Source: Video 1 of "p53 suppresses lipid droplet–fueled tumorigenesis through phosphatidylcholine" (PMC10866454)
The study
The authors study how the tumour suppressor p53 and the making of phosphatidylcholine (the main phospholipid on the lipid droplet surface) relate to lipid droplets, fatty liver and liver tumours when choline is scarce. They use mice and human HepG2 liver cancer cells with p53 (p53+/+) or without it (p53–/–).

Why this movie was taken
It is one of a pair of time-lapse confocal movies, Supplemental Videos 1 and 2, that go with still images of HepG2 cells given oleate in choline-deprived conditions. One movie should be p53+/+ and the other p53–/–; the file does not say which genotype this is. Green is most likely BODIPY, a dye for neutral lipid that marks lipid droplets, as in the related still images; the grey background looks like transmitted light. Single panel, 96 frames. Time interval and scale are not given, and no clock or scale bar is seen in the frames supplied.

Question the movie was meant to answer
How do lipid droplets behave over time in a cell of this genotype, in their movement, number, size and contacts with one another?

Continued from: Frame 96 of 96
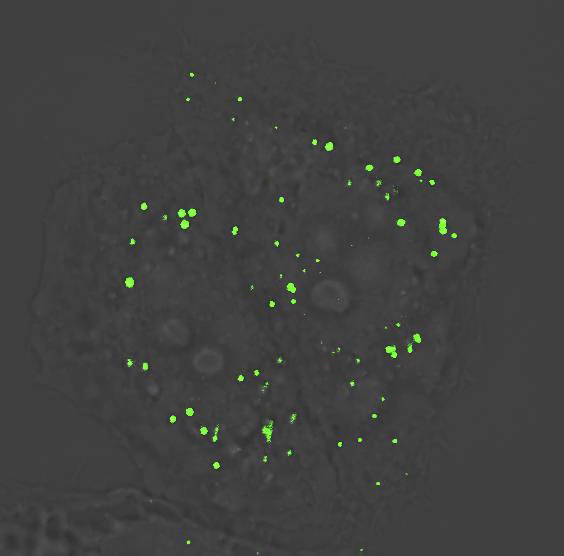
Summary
These HepG2 cells store oleate as triglyceride in droplets coated by a phospholipid monolayer, mainly phosphatidylcholine, which resists merging. Presumed BODIPY marks about 60 small droplets around two nuclei (frame 1). No clock is given, so times are frame numbers.

Droplets moved, docked and parted, perhaps through motors opposed by tethers, and slowed steadily: the typical step fell about fourfold from the first ten frames to the last ten. Many apparent mergers reopened into lobes. A pair below the prominent-nucleolus nucleus parted, rejoined and parted again by frame 56. In the neighbouring cell, a chain in a four-droplet cluster lost one member around frames 27–31; the remaining three stayed distinct to frame 96.

Visible number rose to about 100 by frame 40, stayed near there until about frame 74, then fell back to about 60 by frame 96. Droplets often brightened or dimmed together while nucleolar rings sharpened, and six single droplets that stayed in focus ended within about 12% of their mid-movie area. Focal drift therefore probably explains much of the change, and net lipid synthesis or lipolysis is not shown.

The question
This movie answers the question partly. In these cells, droplets were mobile early and progressively steadier. Contacts were frequent and mostly reversible; some lasted. No fusion was convincing. The cluster's lost member is the most suggestive case, but the three survivors were nearly equal in size at the end, so it may have left focus. No droplet became giant. Such behaviour fits coats sufficient to resist coalescence; in bovine mammary cells, losing CCTα, which lowers phosphatidylcholine, promotes droplet fusion [PMC11901133]. Coat was not measured here.

The paired movie differs: resolved bodies roughly halve, from about 86 to 40, as droplets gather into large, lasting masses, although saturation hides whether they coalesced. The genotype of neither movie is stated, so a p53 effect needs labels, replicates and real times.

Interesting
A tiny BODIPY spot lies within the outline of the prominent nucleolus, on and off, from frame 17 to 96, drifting with it while cytoplasmic droplets rearrange. It could be a nuclear lipid droplet; in hepatoma cells given oleate these recruit CCTα, an enzyme of phosphatidylcholine synthesis [PMC6349838]. Confidence is low to moderate, because a droplet trapped above or below the nucleus could look the same. Z-stacks with lamin and CCTα labels would test it.

The neighbour's three droplets touch for most of the movie without one visibly growing at another's expense. They may be tethered with little lipid transfer. Confidence is moderate for lasting contact, low for the mechanism. Photobleaching one droplet and watching recovery of a fluorescent fatty acid already esterified into triglyceride, with and without CIDE proteins, would test transfer.

Droplet movement slows throughout, and the paired movie slows too, so the slowing is probably not specific to one genotype. Motors may slow or tethers increase, but light damage, cooling or focus could contribute. Confidence is high for the change, low for its cause. Volumetric tracking at lower light, with microtubule and ER labels and nocodazole, would help.

